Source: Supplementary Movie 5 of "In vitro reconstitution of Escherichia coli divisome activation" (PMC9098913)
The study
The authors put purified E. coli cell division proteins on glass-supported lipid bilayers and image them by TIRF microscopy. They compare wild-type FtsA, which anchors FtsZ filaments to the membrane, with the mutant FtsA R286W. There are no cells in the movie.

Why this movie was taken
It is the wild-type FtsA part of a test of how the cytoplasmic peptide of the late division protein FtsN distributes relative to FtsZ. His-tagged, Cy5-labelled peptide was first attached to a bilayer with 0.25% Tris-NTA lipids and unbound peptide washed off; FtsA (not labelled here) and 1.25 µM Alexa488-FtsZ were then added. Four columns, left to right: 0.1, 0.2, 0.4 and 0.8 µM FtsA WT. Top row: Alexa488-FtsZ (grey). Bottom row: Cy5-FtsN peptide (magenta), same column. Scale bars 5 µm. The printed clock (min:s, top left panel) runs from 00:00 to 10:42. The legend gives 2 s per frame, but the file has 197 frames, so the step between movie frames is uncertain.

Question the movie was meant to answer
How are FtsZ and the FtsN peptide distributed on the membrane over time, and does this depend on the FtsA WT concentration?

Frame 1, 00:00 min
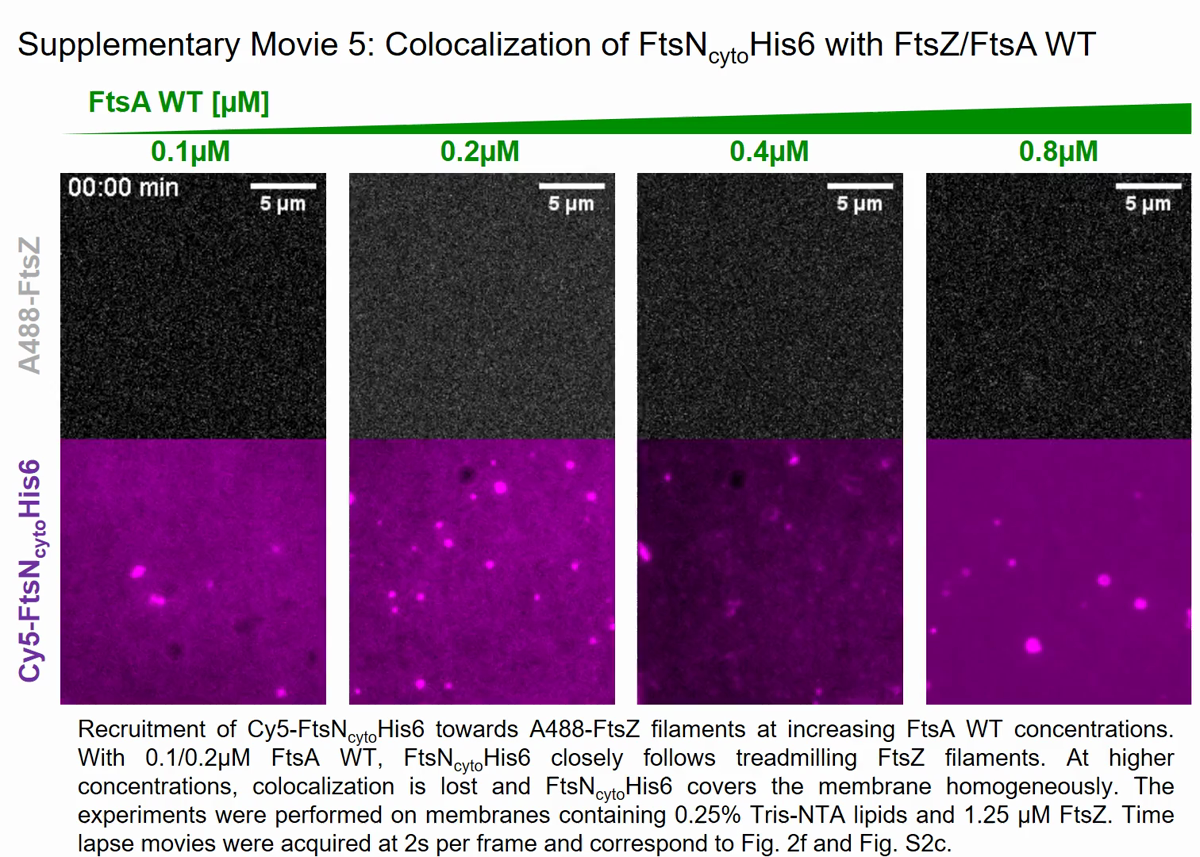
This is a minimal E. coli divisome, rebuilt without cells on a supported lipid bilayer. FtsZ, a tubulin-like GTPase, polymerises into filaments that treadmill, gaining subunits at one end and losing them at the other. It does not bind lipid itself, so actin-like FtsA, which holds the membrane through an amphipathic helix, tethers it. In cells, FtsN crosses the membrane and its short cytoplasmic tail binds FtsA. Here a His-tag on Tris-NTA lipids replaces the transmembrane anchor, so the peptide should be able to diffuse in the bilayer and gather wherever FtsA offers binding sites. The experiment asks whether those sites follow FtsZ filaments, and whether that changes as wild-type FtsA rises eightfold at constant FtsZ.

At 00:00 the peptide is already on the membrane but FtsZ has not assembled there: Alexa488-FtsZ shows only unstructured noise at all four FtsA concentrations. The peptide forms a broadly continuous layer with no filament pattern, although at 0.4 µM it is dimmer and faintly uneven. Its scattered bright spots, present without any FtsZ counterpart, are probably peptide aggregates or adhering lipid, and the few dark patches bilayer defects. FtsA is unlabelled, so its binding cannot be seen directly.

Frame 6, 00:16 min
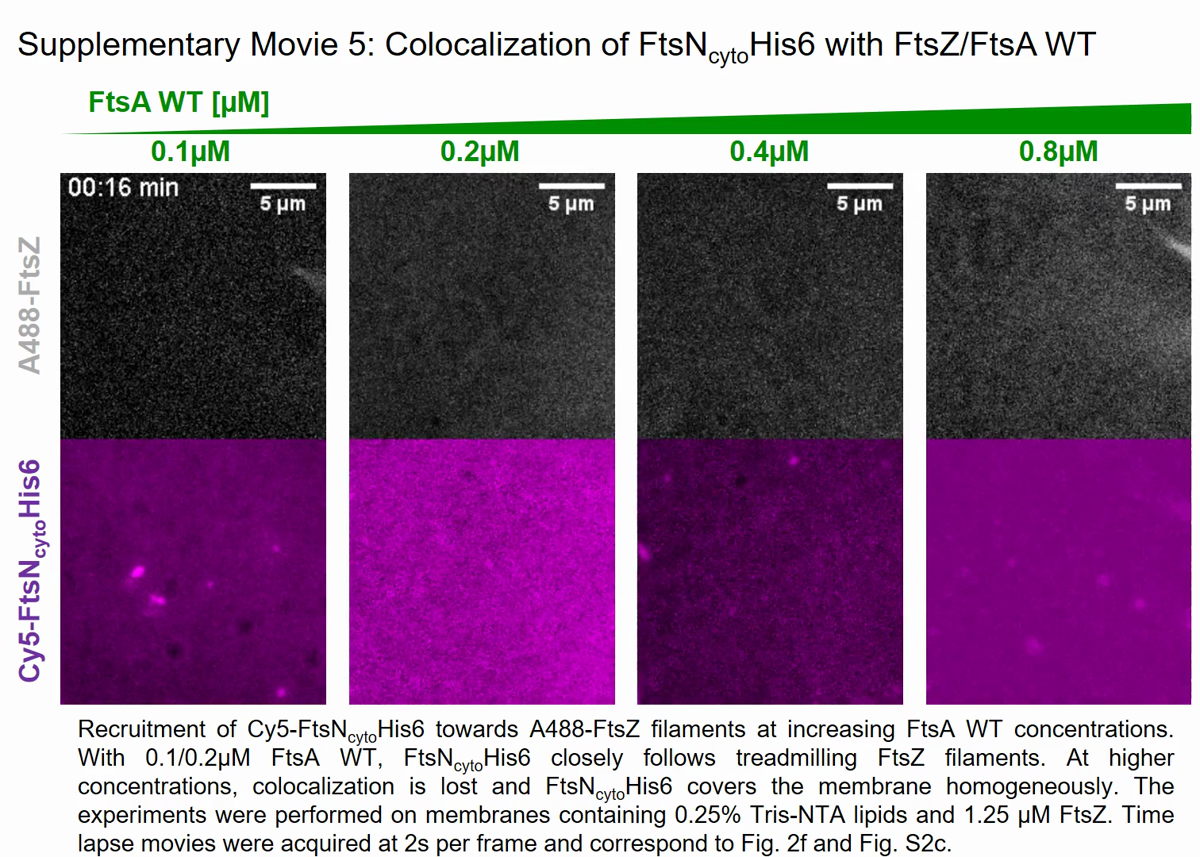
FtsZ is now reaching the bilayer but has not yet built a filament network there. The first sign is at 0.8 µM FtsA, where Alexa488-FtsZ rises from about 00:12 as a haze that is stronger toward one side, with a bright streak at the edge. By 00:16 a fainter streak appears at 0.1 µM and weak unevenness at 0.2 µM, while 0.4 µM is barely changed. This uneven arrival probably reflects freshly added protein mixing in, with the streaks being FtsZ bundles or concentrated solution near the surface. Differences in addition time could explain the order, so it does not yet show an FtsA effect.

The peptide has not gathered into filaments in any column. At 0.2 µM its layer turns brighter and grainier as its spots vanish, and spots also fade at 0.4 and 0.8 µM. Because free peptide was washed away, lost focus and rescaled contrast during the addition are likelier than new binding or dissolving aggregates.

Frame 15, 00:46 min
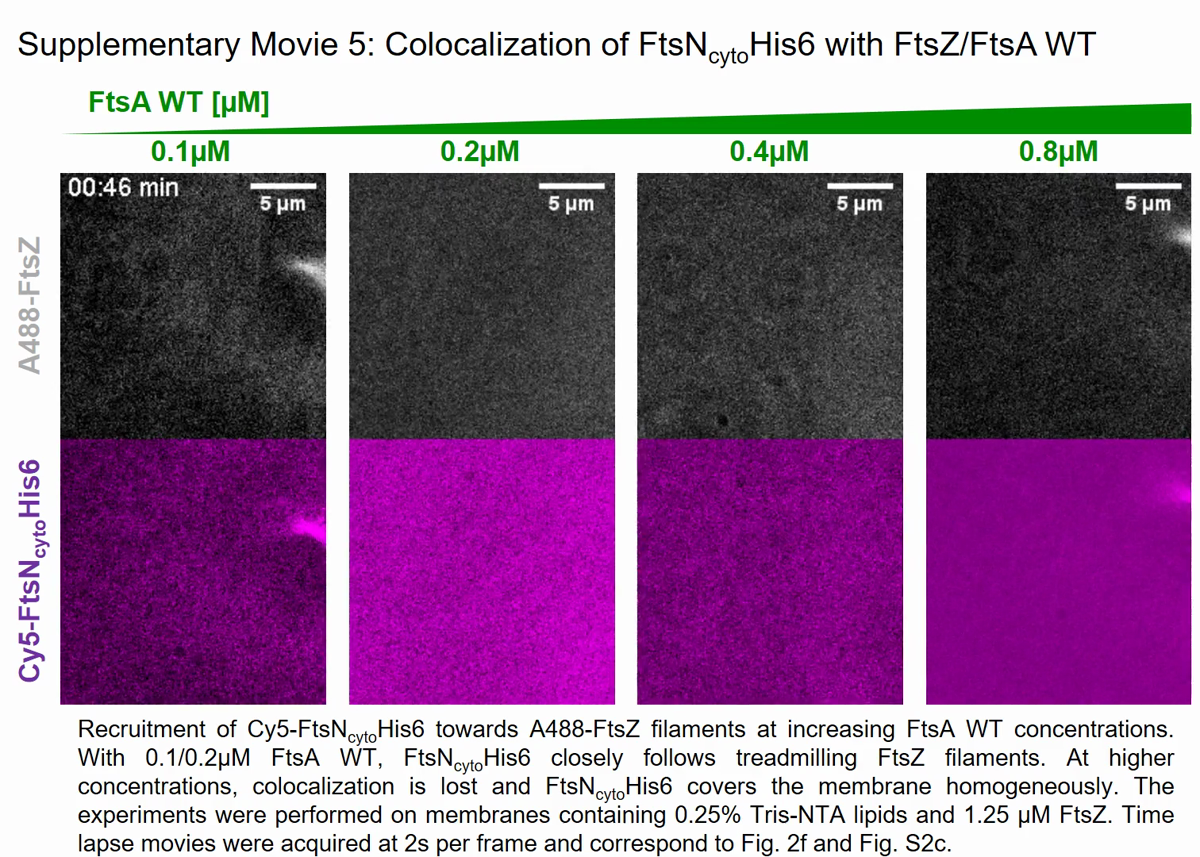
FtsZ has still not assembled a filament network on the bilayer at any FtsA concentration, so the peptide has no FtsZ pattern to follow yet. A weak FtsZ haze grows at 0.1 µM FtsA, but at 0.8 µM the earlier haze fades again. This is not the steady gain expected from growing, membrane-tethered polymer. FtsZ in solution near the surface is a likelier source.

The edge streaks at 0.1 and 0.8 µM now have a peptide counterpart, but this is weak evidence of recruitment. They hardly move for about 30 s and sit at similar positions in separate experiments at opposite ends of the FtsA range. I would therefore revise my reading of them as FtsZ bundles or concentrated solution: stray excitation light is likelier, as are the faint FtsZ-channel rings at 0.4 µM.

The peptide otherwise stays unpatterned. Its spots vanish at 0.1 µM too as the layer becomes grainier, consistent with lost focus and rescaled contrast.

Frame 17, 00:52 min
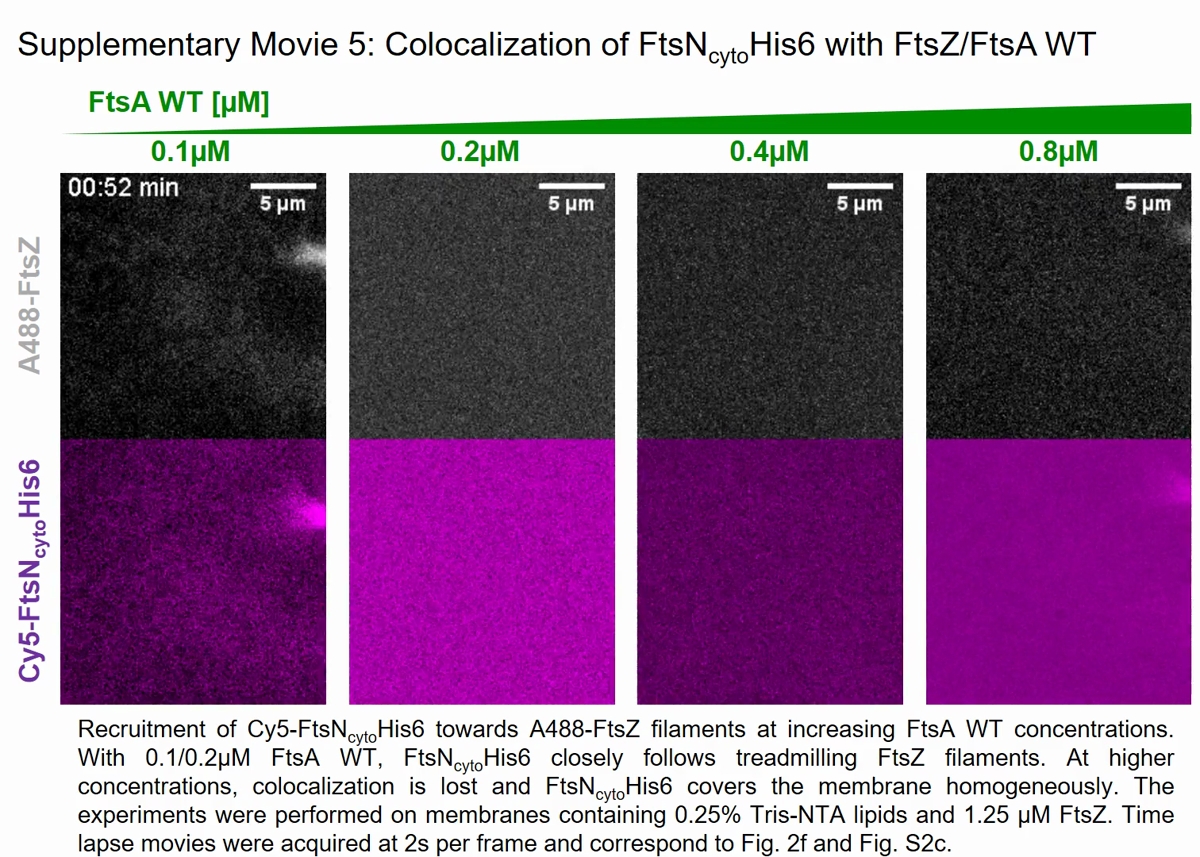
FtsZ still shows no filaments at any FtsA concentration, and the peptide remains unpatterned. At 0.4 µM FtsA, the FtsZ haze and the peptide signal dim together between 00:48 and 00:52, and the haze's faint rings and dark spot disappear. Loss of protein from the membrane is an unlikely cause. Tris-NTA normally holds a His-tag far longer than a few seconds, and FtsZ leaving should not take the lipid-anchored peptide with it. A change in focus or illumination would dim both channels at once.

The edge streaks also change in step in both channels, shifting by about a micrometre at 0.1 µM and fading at 0.8 µM, which further supports stray light over FtsZ bundles recruiting peptide.

In solution, FtsZ polymerises within seconds of receiving GTP, so slow nucleation need not explain the delay. Incomplete mixing is possible, and with the membrane probably out of focus, early filaments could be present but unseen. These frames therefore cannot time assembly or compare FtsA doses.

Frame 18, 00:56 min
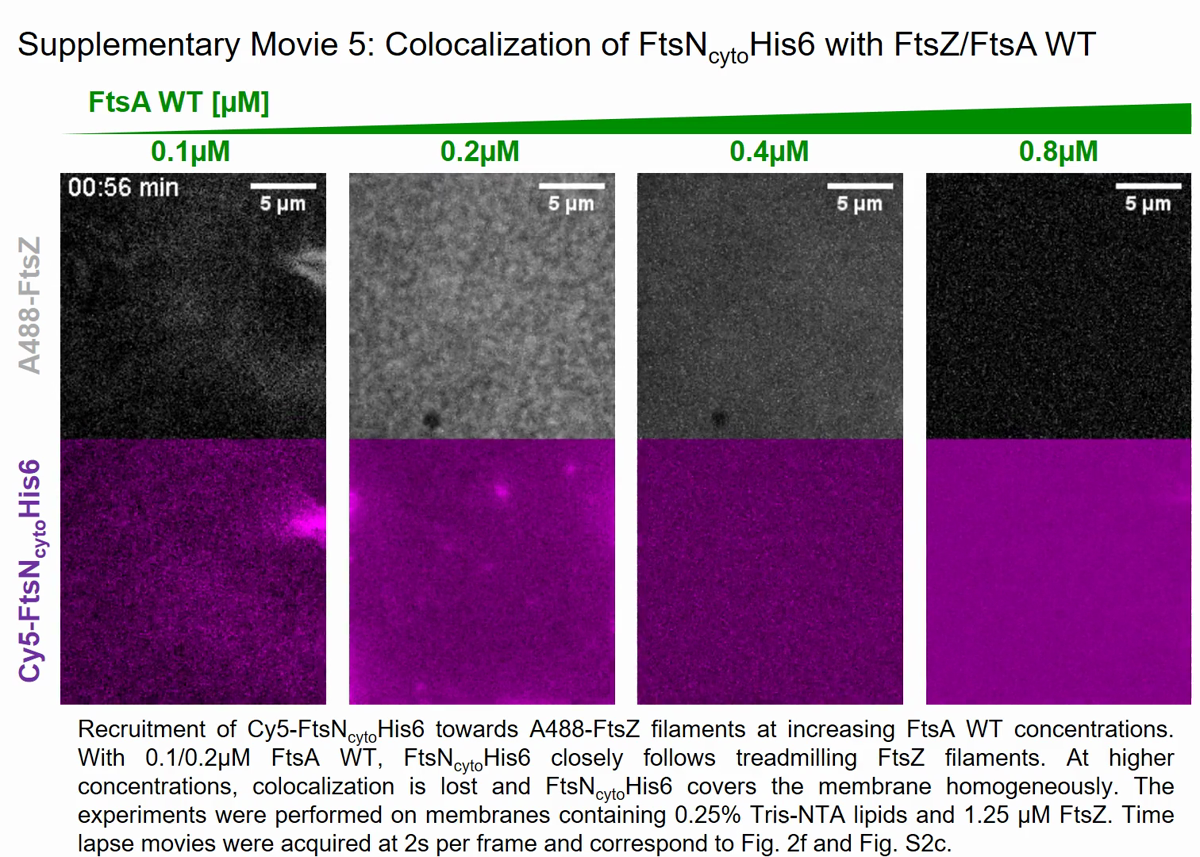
FtsZ has assembled on the bilayer at 0.2 µM FtsA. Between 00:52 and 00:56 its featureless signal becomes a dense, brighter mottle of patches about a micrometre across or smaller, probably short, overlapping filaments and bundles tethered by FtsA but not yet resolved singly. The peptide's bright spots return in the same interval, so the membrane has come back towards focus. Some assembly therefore probably happened unseen, and the abrupt appearance does not measure its rate.

The peptide already shares this mottle weakly. By eye its layer looks smooth, partly because the two channels' images are displaced by about 0.4 µm; with that displacement removed, its faint texture matches the FtsZ pattern well above chance (correlation about 0.26, where mismatched positions give 0 ± 0.04). Peptide has therefore probably begun to gather at filament-bound FtsA by the time the filaments can be seen. Its lower overall signal more likely reflects refocusing or contrast than peptide leaving.

At 0.4 µM the FtsZ haze returns without filaments, and 0.8 µM remains featureless. With focus differing between columns, this is not yet an FtsA dose effect. The dark FtsZ spot sits at the same place at 0.2 and 0.4 µM, so it is optical, not a bilayer defect.

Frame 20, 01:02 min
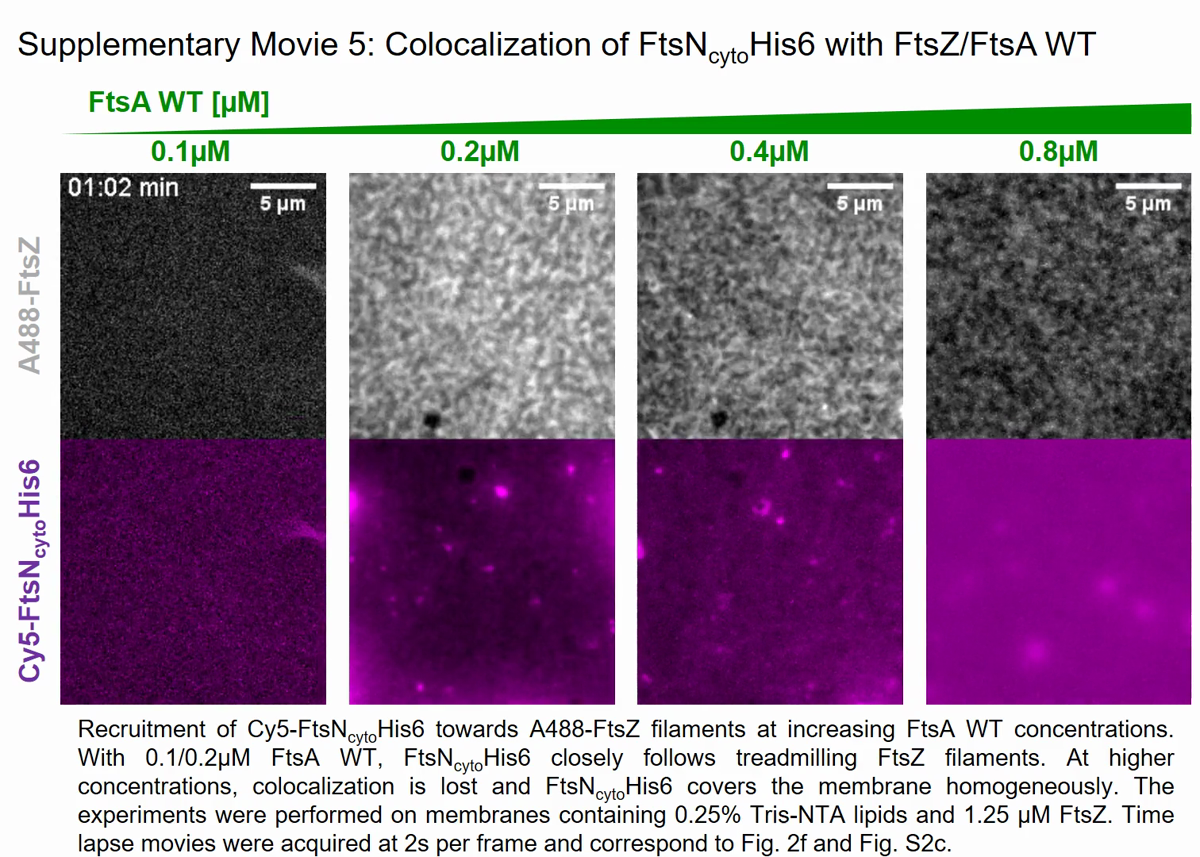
FtsZ polymer is now visible on the bilayer at 0.2, 0.4 and 0.8 µM FtsA, so wild-type FtsA can tether it across at least this fourfold range. At 0.2 µM the mottle sharpens into a dense mesh of short, curved strands. At 0.4 µM a faint texture at 00:58 has become a similar mesh by 01:02, and at 0.8 µM a coarser, blurrier mottle appears after 00:58. The strands are probably overlapping filaments and small bundles, but treadmilling cannot be judged yet.

Peptide spots sharpen or reappear in these same three columns, so refocusing again reveals polymer that may have assembled earlier. The spots at 0.8 µM remain blurred, so its coarser FtsZ pattern may be focus rather than FtsA dose. At 0.1 µM no spots or filaments show, and both channels dim together, so FtsZ assembly there remains unknown.

The peptide now follows the FtsZ mesh at 0.2 and 0.4 µM, although the displacement between the two channels (about 1.2 µm at 0.4 µM) hides this from direct comparison. With it removed the patterns correlate at about 0.48 and 0.40, so peptide is probably gathering at filament-bound FtsA in both. At 0.8 µM no match is detectable, but blur could hide one.

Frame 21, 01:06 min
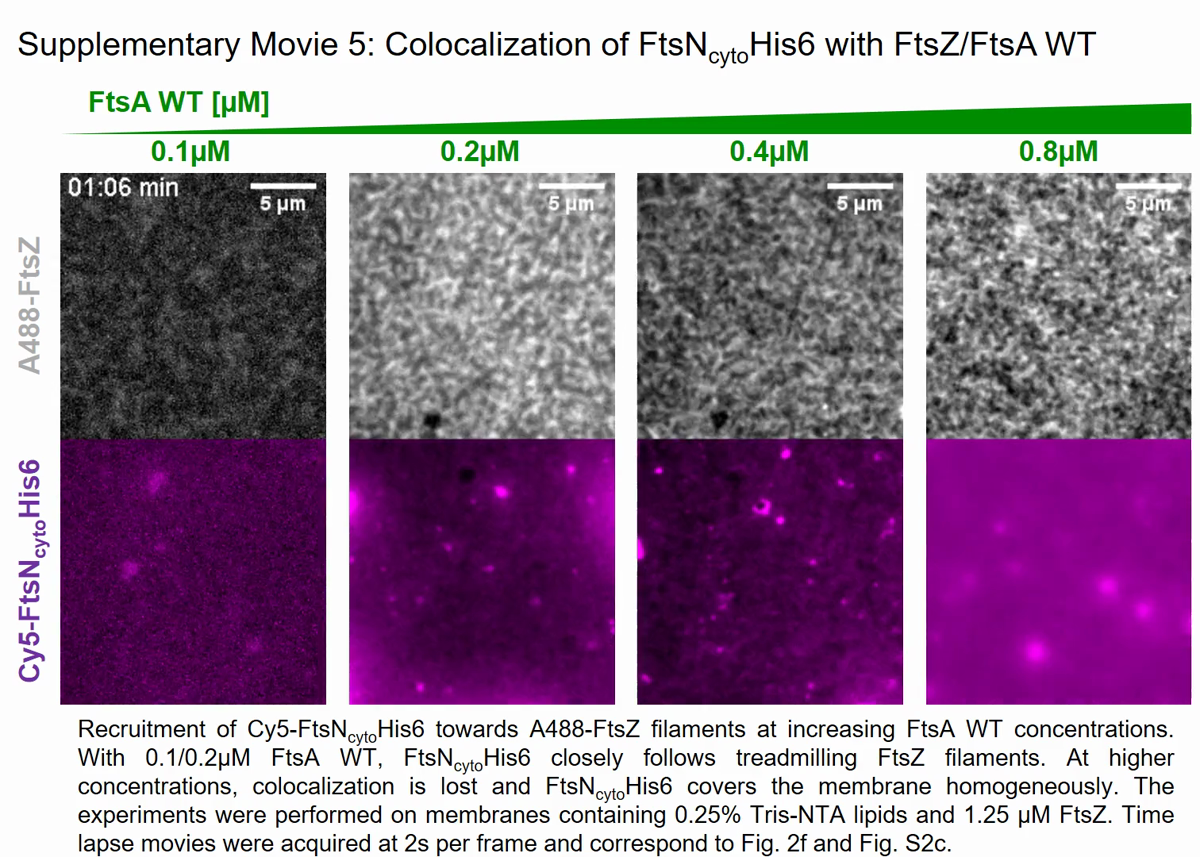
FtsZ polymer is now at least faintly visible on the bilayer at all four FtsA concentrations. At 0.8 µM the blurry mottle resolves by 01:06 into a brighter, dense mesh of short strands like those at 0.2 and 0.4 µM, so its earlier coarseness was probably focus rather than an effect of FtsA dose. At 0.1 µM weak FtsZ patches appear as peptide spots return and the edge streak vanishes from both channels, which fits refocusing and stray light. The patches may be sparse or still blurred filaments, so their dimness cannot yet be put down to scarce FtsA anchors.

The peptide's faint texture matches the FtsZ pattern at 0.1, 0.2 and 0.4 µM once the channels are aligned, with correlations of about 0.36, 0.51 and 0.45. At 0.8 µM the match is barely above chance at about 0.09, as expected if FtsA binding sites covered the whole membrane. However, the peptide spots there remain blurred while FtsZ is sharp, so poor focus in the peptide channel could also hide a pattern.

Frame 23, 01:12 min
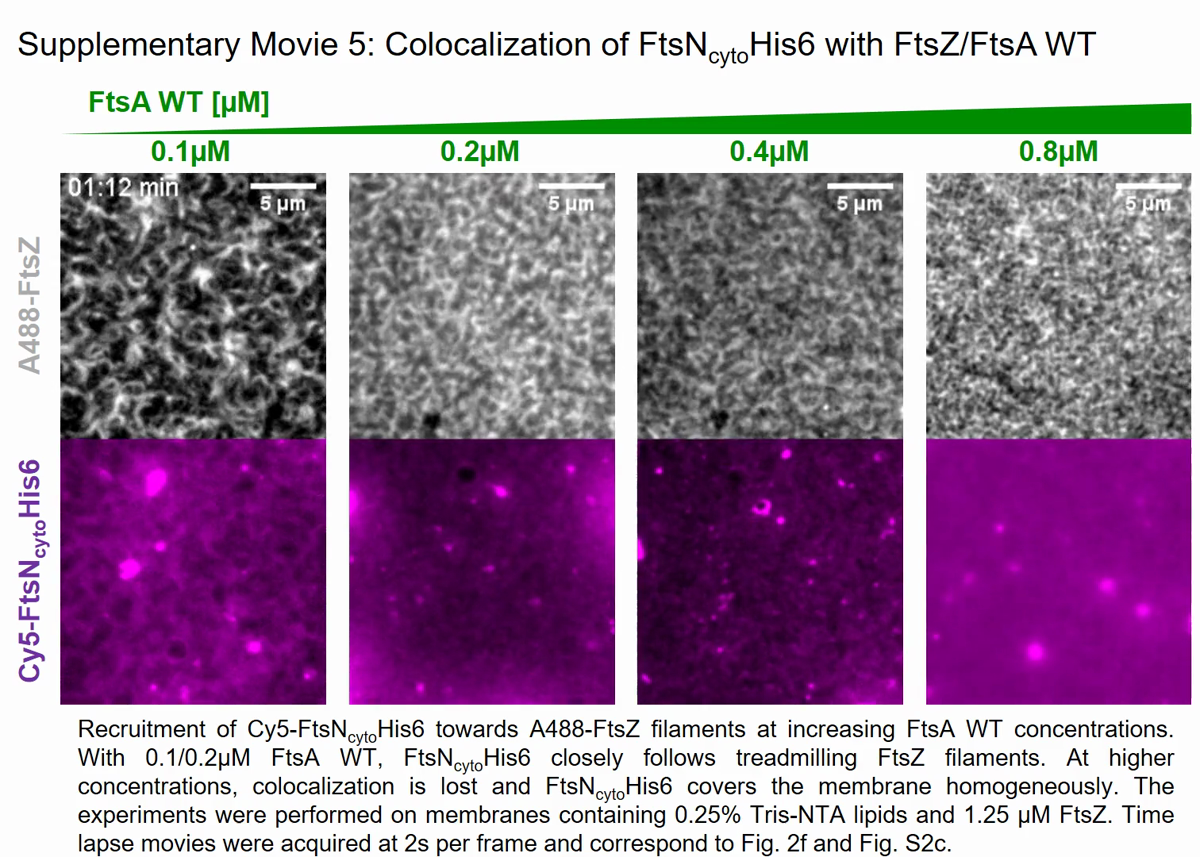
FtsZ has built an open network of curved strands and loops at 0.1 µM FtsA, with gaps of roughly a micrometre between them, so even this little FtsA tethers extensive polymer. The weak patches of 01:06 were therefore mostly blurred filaments. They were partly resolved by 01:08 and sharp by 01:12 as the peptide spots sharpened too, so refocusing explains much of the gain and this is not an assembly rate.

The peptide layer at 0.1 µM now shows a mesh that follows the FtsZ strands closely: with the roughly 0.4 µm displacement between channels removed, the two patterns correlate at about 0.76. This is what binding to filament-bound FtsA predicts. The modulation is shallow, under a tenth of the displayed layer brightness, so much peptide also lies between strands, probably diffusing unbound. The match is about 0.58 at 0.2 µM and 0.52 at 0.4 µM.

At 0.8 µM the FtsZ mesh looks finer and more crowded, while the peptide is almost featureless and matches it only weakly, at about 0.16. Its spots are tighter than before, which weakens blur as the explanation and favours FtsA sites spread across the membrane, perhaps beyond the filaments.

